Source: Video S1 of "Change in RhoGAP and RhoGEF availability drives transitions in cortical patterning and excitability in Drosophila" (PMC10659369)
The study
The authors ask how proteins that switch RhoA on (RhoGEFs) and off (RhoGAPs) affect actomyosin patterning in the female germline and early embryo. In egg chambers, nurse cells transfer their cytoplasm to the oocyte ("dumping").

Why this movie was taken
It compares egg chambers, dissected and cultured ex vivo, with altered RhoGAP15B (a RhoGAP) or Ect2/Pebble (a RhoGEF). Grey signal is Sqh::GFP, the myosin II regulatory light chain, expressed in all cell types including the somatic follicle cells covering the nurse cells. Maximum-intensity projections, confocal. Top row: wild type; RhoGAP15B mutant (heterozygous, GAP domain deleted); RhoGAP15B RNAi. Bottom row: Ect2 mutant (heterozygous pbl3 null); Ect2 RNAi; Ect2 overexpression (OE). RNAi and overexpression are germline-specific. In the matching figure images the oocyte lies to the right, out of view. Scale bars 50 µm. Clocks are hr:min:sec; zero is not aligned between panels, and time steps differ (12 to 30 s). Panels go black at different times; only the RhoGAP15B mutant remains in the last frame.

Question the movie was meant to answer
How do nurse cell myosin and cell shape and size change over time in each genotype, and do they differ from wild type?

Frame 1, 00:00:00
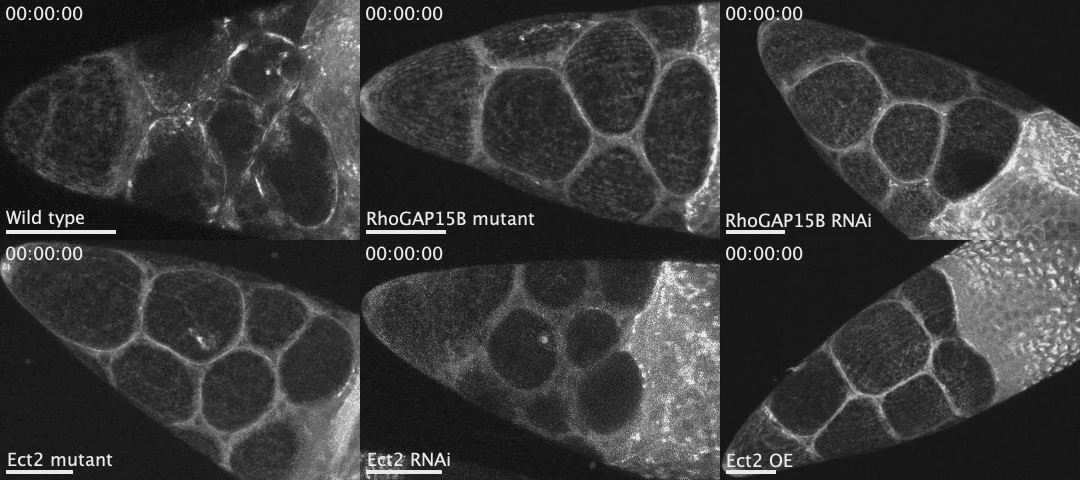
Each egg chamber contains sister germ cells, the nurse cells, which make cytoplasm for the oocyte and pass it on through ring canals. Follicle cells enclose them: a thin stretched layer over the nurse cells, and a thicker epithelium toward the oocyte, where Sqh::GFP is strong. From other work, dumping begins by pressure-driven flow from smaller to larger cells, then needs cortical actomyosin contraction, seen as travelling myosin waves, to empty the nurse cells. RhoA drives this contraction by activating Rho kinase, which phosphorylates Sqh. Ect2 should raise RhoA activity and RhoGAP15B should lower it, so the experiment tests whether contraction depends on their balance.

The wild-type nurse cells already look contractile: several are irregular and separated, with myosin concentrated in bright cortical patches and arcs, so this chamber is probably well into dumping. Most nurse cells in the other chambers are plump and tightly packed, with more even myosin along their borders, suggesting an earlier stage. Ect2 RNAi nurse cells have faint, diffuse borders, consistent with weak myosin recruitment, though that panel is noisy. Fine parallel striations over RhoGAP15B-mutant cells follow the curved outlines and may be a domed cortex sampled by successive optical sections rather than actomyosin bundles. Differences in starting stage mean genotype effects cannot be judged yet.

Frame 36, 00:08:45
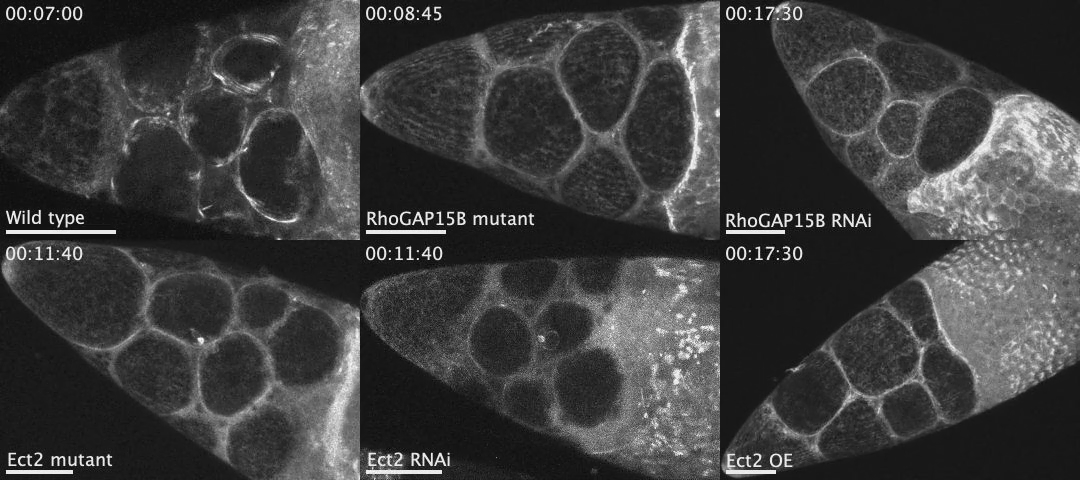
Wild-type nurse cells are repeatedly squeezing and relaxing. Over 7 minutes, bright Sqh::GFP arcs form, fade and reappear on other stretches of cortex, while the cells alternate between rounded and distorted outlines. This fits local pulses of RhoA-driven contraction followed by release, although cell size changes little.

Most of the other chambers are already transferring cytoplasm while their cortical myosin stays an even ring, so this is probably the early, pressure-driven phase. In RhoGAP15B RNAi, one central nurse cell loses more than half its projected area in 17.5 minutes, its larger central neighbour about a quarter, and the cell beside the oocyte about a sixth. The Ect2 mutant's larger central cell loses about a third in under 12 minutes, a similar early pace, and the RhoGAP15B mutant's central cells lose 10 to 20% in under 9 minutes. Ect2 OE cells lose about 15 to 25% in 17.5 minutes.

In Ect2 RNAi, nurse cells round up and separate, the central one losing about a fifth of its area, and their borders stay faint; a ring between two of them is probably a ring canal. Unequal elapsed times and starting stages still prevent ranking the genotypes.

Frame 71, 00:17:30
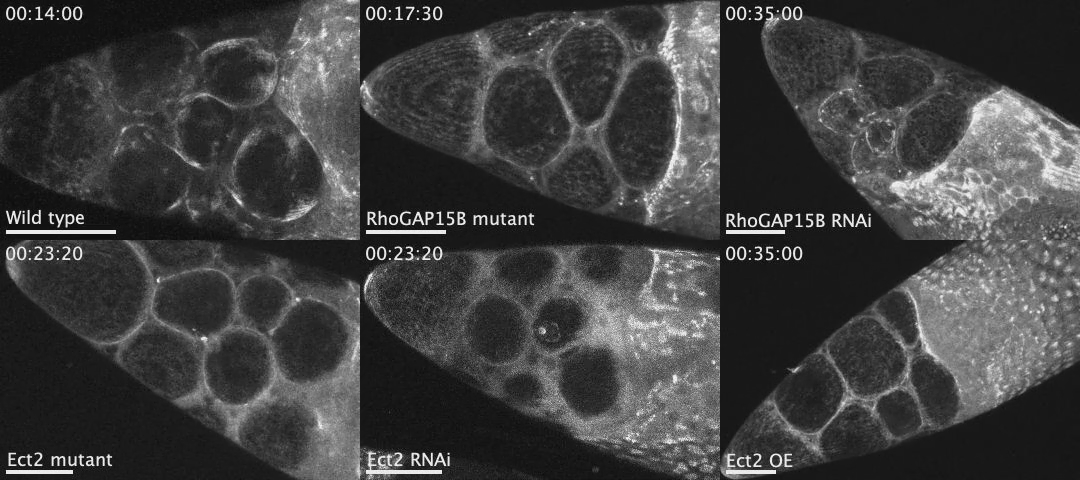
The RhoGAP15B RNAi germline appears to be leaving the even-ring, probably pressure-driven phase. The two central nurse cells keep shrinking, and from about 26 minutes their smooth Sqh::GFP rings break into bright cortical foci, while the larger cell against the oocyte keeps its even border and most of its size. The smaller central cell has by then lost about three quarters of its starting area, so most of its emptying came before myosin became patchy. Local foci preceding waves are also seen in another chamber of this study (Video S3), so the change is probably the normal progression, driven by local RhoA activation. The folded follicle epithelium nearby looks smoother, perhaps stretched by the filling oocyte.

Wild-type nurse cells still squeeze and relax over a few minutes as arcs move around their cortex, with little net change in the central and oocyte-adjacent cells, so visible contractility alone does not guarantee transfer.

RhoGAP15B-mutant central cells lose a further sixth or so of their area in under 9 minutes, and Ect2 OE cells 15 to 25% in 17.5 minutes, all with continuous borders. In the Ect2 mutant, shrinkage of the central cells slows to about a tenth. In Ect2 RNAi, a small lower nurse cell fades from view by about 19:40 and is clear again by 23:20, so its change is not simple emptying.

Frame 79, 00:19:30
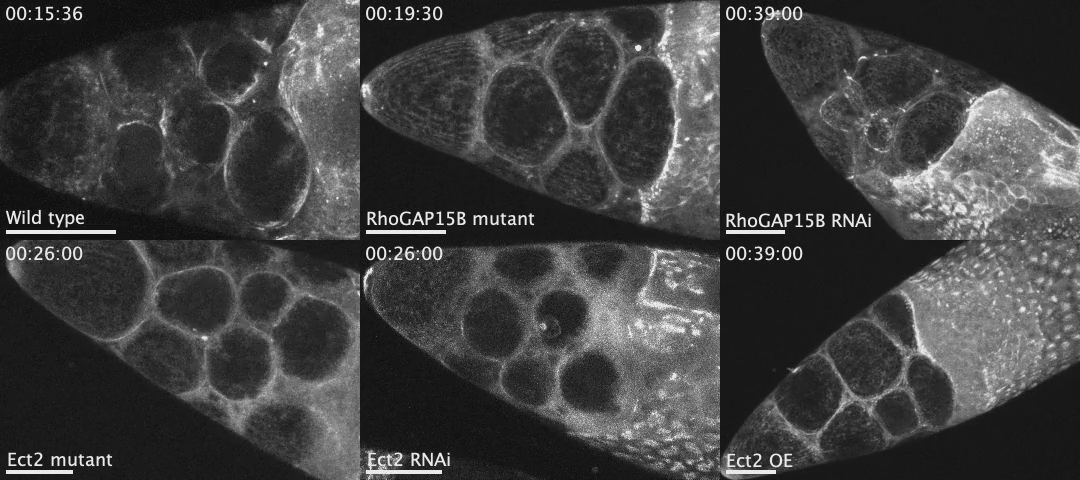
Wild-type nurse cells pass deformation back and forth over about a minute and a half. The large cell beside the oocyte loses the myosin arc on its side facing the upper nurse cell and bulges there within about 40 seconds, while dense Sqh::GFP persists at its opposite end. This fits contraction at one end pushing cytoplasm toward a weaker cortex. The lower nurse cell narrows behind a bright arc as its central neighbour widens into that space. The cells may be exchanging cytoplasm through ring canals or only reshaping each other, since flow itself is unlabelled.

In RhoGAP15B RNAi, bright foci and short arcs reposition around the shrunken cells and now appear on the border of the larger cell above them, so cortical reorganisation is spreading to that cell.

In Ect2 RNAi, the small lower nurse cell enlarges while its neighbour beside the oocyte loses nearly a fifth of its area. The opposite changes suggest cytoplasm moving back from the larger cell into the smaller one, and the central cell, which keeps its size, argues against a shift of the whole chamber in depth. The other genotypes change little.

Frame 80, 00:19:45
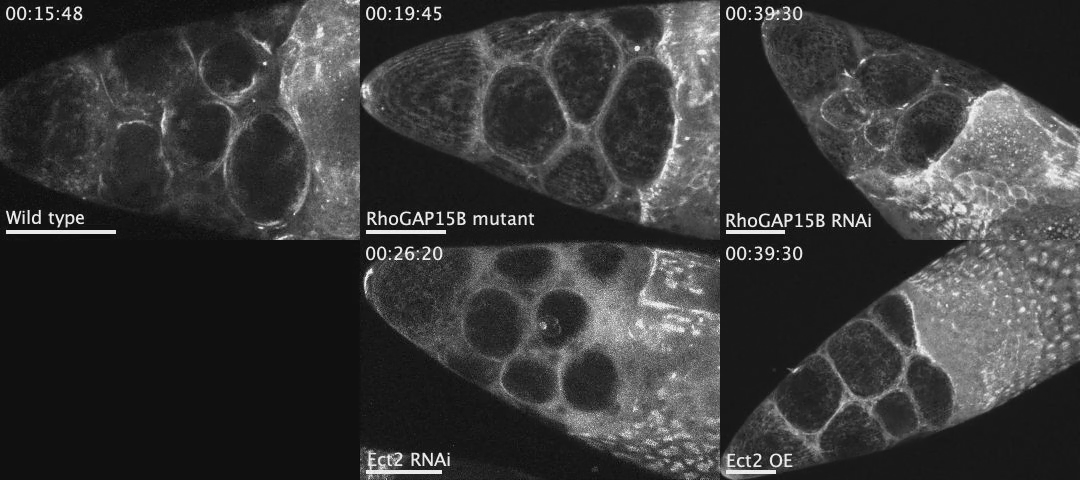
The Ect2 mutant recording ends here, so its blank panel says nothing about the cells' fate. Over 26 minutes its larger central nurse cell lost about two fifths of its projected area, mostly in the first 12 minutes, and the smallest measured cell about a third, while the tip and oocyte-adjacent cells kept most of their size. Sqh::GFP borders stayed continuous, without clear travelling arcs. Halving Ect2 therefore allowed the early, probably pressure-driven transfer in this chamber. It could delay the contractile phase, or this chamber may simply not have reached it; one wild-type copy of the gene remains, so Ect2 activity is not absent.

The RhoGAP15B RNAi cortex remodels within 30 seconds: the smallest shrunken nurse cell's scalloped, punctate ring becomes smoother, its neighbour rounds up, and the larger cell above gains a clearer, rounder border. Such rapid change fits local contraction and relaxation, probably from fluctuating RhoA activity, rather than steady emptying.

In 12 seconds, wild-type cells only shift myosin modestly along facing cortices, while the cell beside the oocyte keeps its dense myosin patch at its far end. The other chambers show no clear change.

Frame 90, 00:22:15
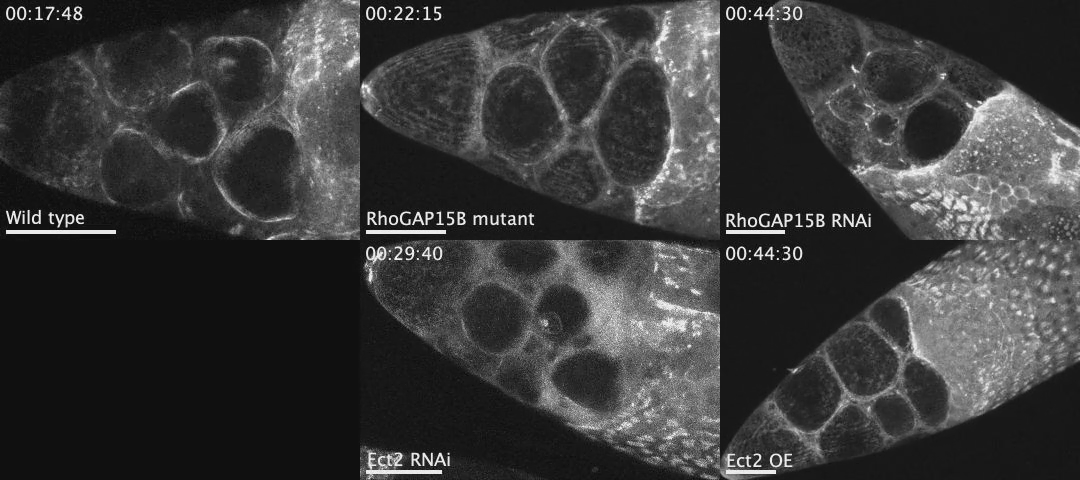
Wild-type nurse cells are moving contraction around their cortex within about two minutes. In the large cell beside the oocyte, Sqh::GFP thins along the oocyte-facing side while a fibrous band builds where it faces the other nurse cells, and the round cell is reshaped into a blunt triangle. The central cell compacts between bright arcs as its lower neighbour swells with little cortical myosin. This fits travelling zones of RhoA-driven contraction pushing cytoplasm toward relaxed regions, probably including neighbouring cells, although transfer is not visible directly.

In Ect2 RNAi, a small lower nurse cell shrinks and fades within about two and a half minutes while its larger neighbour widens toward it. Since this small cell had recently enlarged, exchange may be reversible; a shift in depth is also possible. Either way, weak cortical myosin does not abolish fast shape changes.

RhoGAP15B RNAi cells keep reshaping with bright foci, but the large cell against the oocyte has yet to empty. RhoGAP15B mutant cells narrow slightly; Ect2 OE barely changes.

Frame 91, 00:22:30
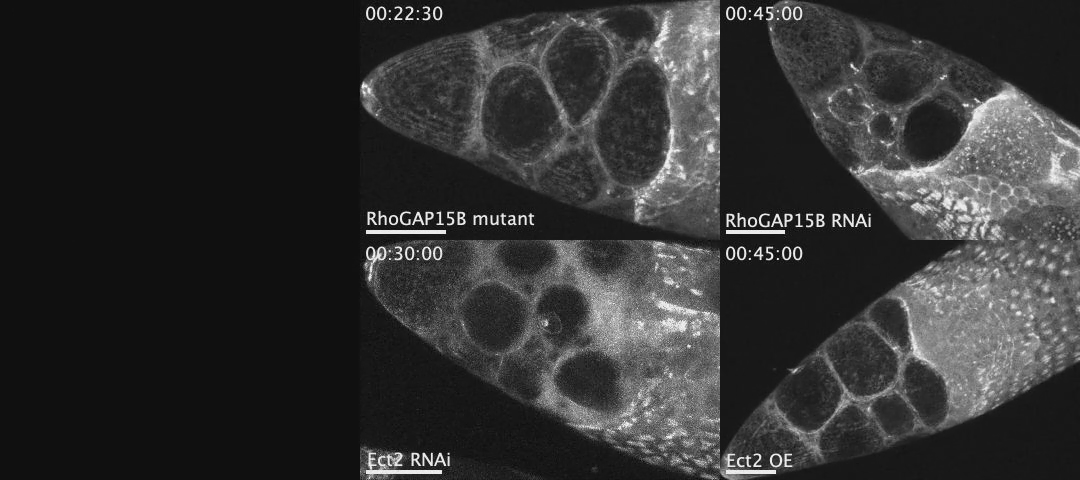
The wild-type recording ends here, so its blank panel is not an outcome. Over nearly 18 minutes its nurse cells kept moving Sqh::GFP arcs around their cortex and changing shape, yet they had not emptied when last seen. Wild type therefore gives a reference for mobile cortical contraction, probably from shifting RhoA activity, but not for the time needed to complete dumping.

In the RhoGAP15B RNAi chamber, local remodelling continues within 30 seconds: the shrunken nurse cells shift their beaded myosin and outlines, the foci at the edge of the cell above them dim, and the large cell against the oocyte becomes rounder without clear loss of size. This fits brief cortical contraction and release redistributing tension, rather than measurable emptying.

Ect2 RNAi cells round slightly, still with faint borders. Ect2 OE and RhoGAP15B mutant cells hold their shapes and continuous cortical myosin, as expected over such short intervals.

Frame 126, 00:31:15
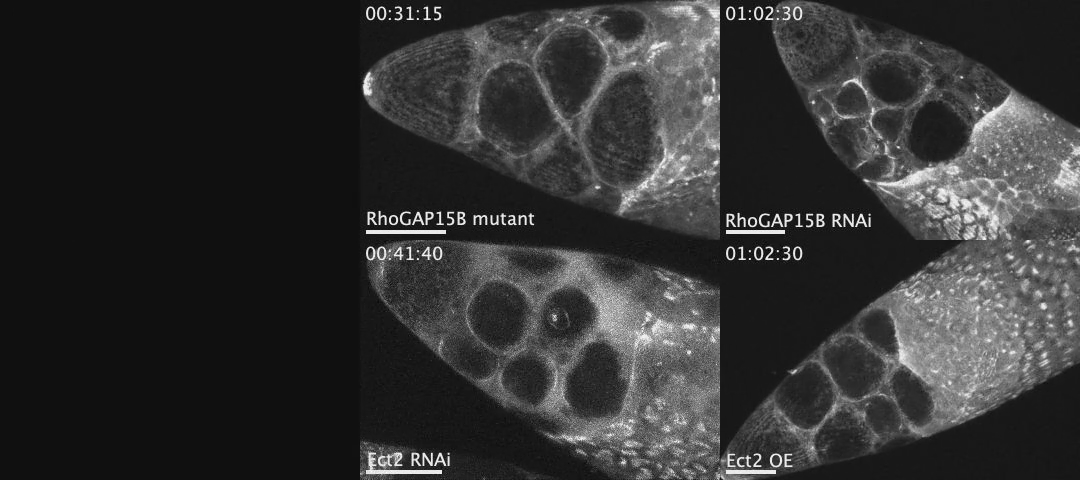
Germline-Ect2 RNAi does not stop nurse cells reshaping one another. Over nearly 12 minutes, the small lower nurse cell fades or shrinks and then returns as a clear, round profile about every five minutes, and its larger neighbour beside the oocyte widens each time the small cell is lost. The central nurse cell keeps its size and brightness throughout, so the cycle is not the whole chamber moving in depth. Reversible squeezing, with cytoplasm probably passing back and forth, fits best, although tilting of these two cells is not excluded. Thin Sqh::GFP rims come and go on these cells, so cortical recruitment is weak rather than absent, perhaps through residual Ect2 or another RhoGEF. Net emptying is small.

In RhoGAP15B RNAi, bright arcs and rings keep rearranging around the shrunken cells, consistent with vigorous local contraction, but the two larger cells barely shrink in 17.5 minutes.

Ect2 OE nurse cells round apart and keep emptying without obvious travelling arcs, the largest losing about a quarter of its area. RhoGAP15B-mutant central cells lose 5 to 10% in under 9 minutes and now stand at about 55 to 60% of their starting area. Bright foci flare from about 24 minutes at the end of the border between them, the first sign of local contraction there, although a ring canal could contribute.

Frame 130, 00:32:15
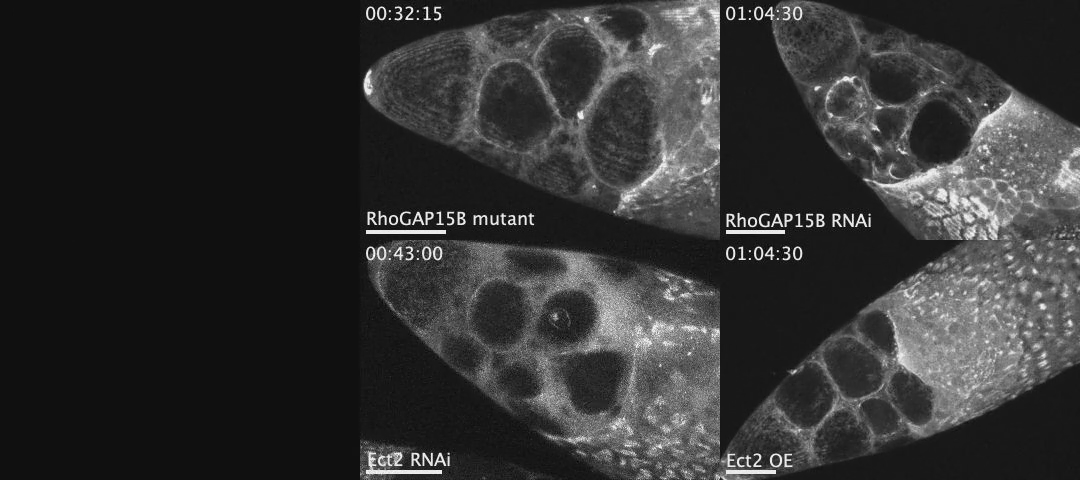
The RhoGAP15B-mutant nurse cells are making and breaking contact where the central cells meet the oocyte-adjacent cell. The gap there, open at 30:15, has closed by 31:15, with the lower central and oocyte-adjacent cells briefly pressed along a straight border. Within the next minute it reopens as the upper central cell's pointed end becomes blunt, and a bright Sqh::GFP focus appears on one side of that end. Because the gap opens before the focus brightens, tension elsewhere in the cortex may have started the change. This fits growing local contractility at this junction rather than a sudden onset.

In RhoGAP15B RNAi, the shrunken cells cycle fast: within two minutes the upper one flattens, then rounds with a beaded ring, while its lower neighbour clears into a distinct profile and crumples again as arcs break up around it. This fits strong, rapidly changing contraction, while the large cell against the oocyte keeps its size.

In Ect2 RNAi, two lower cells shrink and lose their rims as the oocyte-adjacent cell widens, repeating the earlier reversible exchange. Ect2 OE holds steady.

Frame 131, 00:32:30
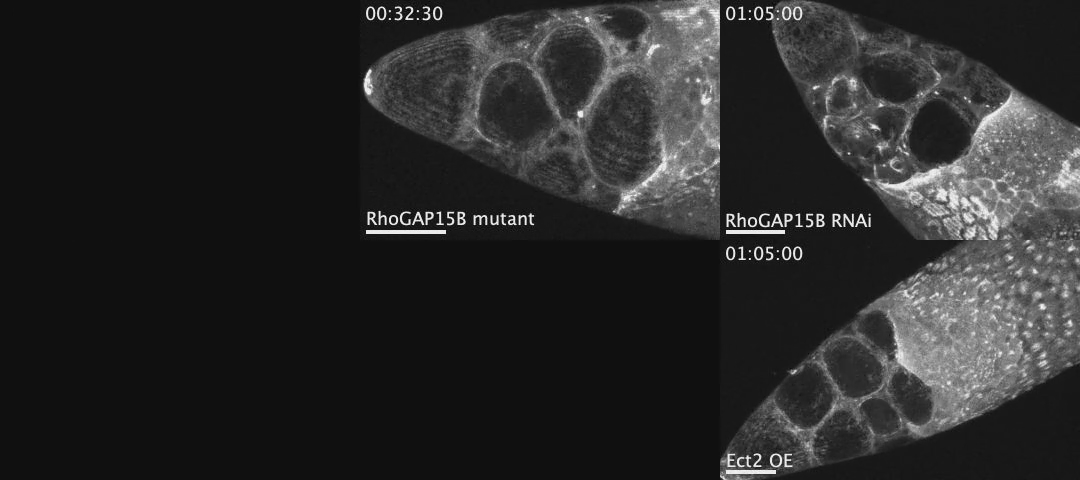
The Ect2 RNAi recording ends here at about 43 minutes, so its blank panel is not an outcome. When last seen, its nurse cells were rounded, widely separated and still large, with faint Sqh::GFP borders. The central cell had lost only about a quarter of its projected area, nearly all of it in the first 12 minutes, and after that neighbours reshaped one another reversibly with little net emptying. This fits an initial pressure-driven flow followed by weak cortical contraction that deforms cells without driving sustained transfer. A long-delayed dumping phase cannot be excluded.

In RhoGAP15B RNAi, the upper shrunken nurse cell collapses from a round, beaded ring into a narrow, irregular profile within 30 seconds, while myosin foci rearrange around its lower neighbour. The larger cell above them gains bright foci along its oocyte-facing edge, so cortical contraction is again reaching it. The cell against the oocyte keeps its size, making this reshaping rather than measurable emptying.

In the RhoGAP15B mutant, the myosin focus at the tip of the upper central cell persists for another 15 seconds, without a spreading arc. Ect2 OE cells hold steady.

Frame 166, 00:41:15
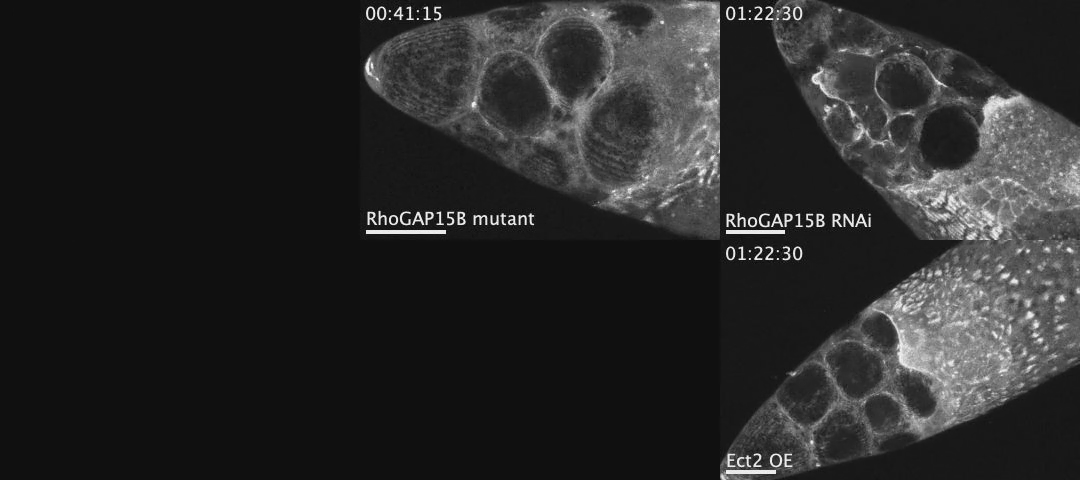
The RhoGAP15B RNAi germline is contracting strongly without emptying smoothly. Over 17.5 minutes its already shrunken nurse cells repeatedly crumple and round up as Sqh::GFP arcs form and break apart. From about 1:14 a broad profile opens between the tip cell and the upper central cell, and by 1:22:30 it ends in a bright, scalloped, bleb-like cortex at the outer edge. A previously collapsed cell has probably refilled, with neighbours squeezing cytoplasm back through ring canals, although a depth shift is possible. The upper central cell rounds within a brighter rim without clear loss of area, and the cell against the oocyte loses little. Excess RhoA activity could explain the vigour, but myosin is no more uneven around these cells than in wild type.

In the RhoGAP15B mutant, the separation persists and the lower central cell shrinks by about a tenth. A larger myosin focus builds at the junction of the central cells between about 33 and 35:30 and is gone by 36:15; others appear briefly at cell edges, but no travelling arc develops.

Ect2 OE's largest central cell shrinks by about a tenth and the oocyte-adjacent cell by about a fifth within continuous rims, so overexpression has not visibly triggered wild-type-like arcs in this chamber so far.

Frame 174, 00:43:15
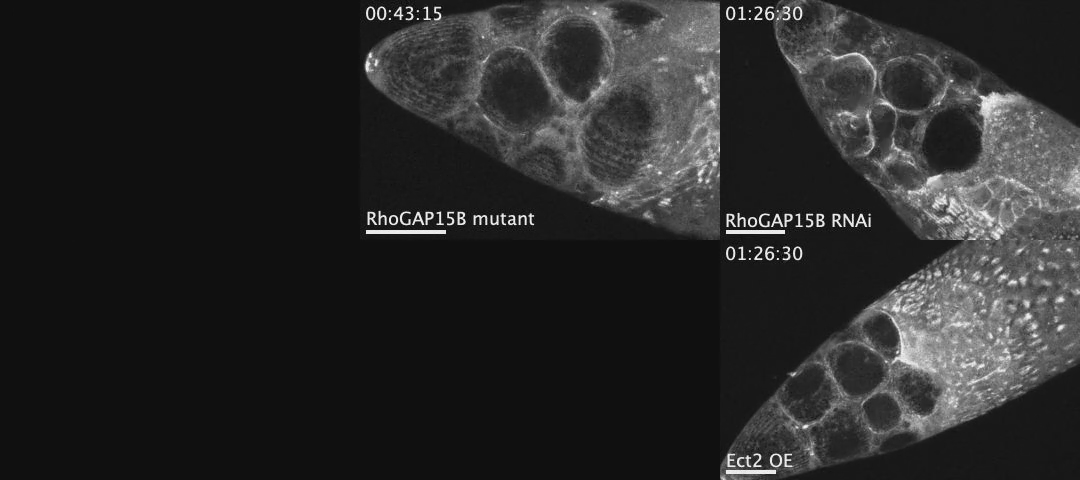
RhoGAP15B RNAi nurse cells can move contraction around the cortex, not just flicker in place. In the refilled cell, dense Sqh::GFP starts at the bleb-like outer edge, gathers along the side facing the small cells within about 90 seconds, then appears on the side facing the upper central cell, ending as a smooth arc over that side and the outer end by 1:26:30. This resembles the shifting wild-type arcs, so losing this RhoGAP leaves the cortex able to turn contraction off behind the moving zone. The refilled cell compacts and rounds at the same time, consistent with cytoplasm being pushed out through ring canals, although a depth shift is possible. The small cells below still crumple and reopen within a minute. The large cell against the oocyte keeps the same size, so it either receives little or passes on as much as it receives, and delivery to the oocyte cannot be read from it.

RhoGAP15B mutant cells change shape only slightly as the focus on the tip cell's edge fades. Ect2 OE cells keep their size and continuous rims.

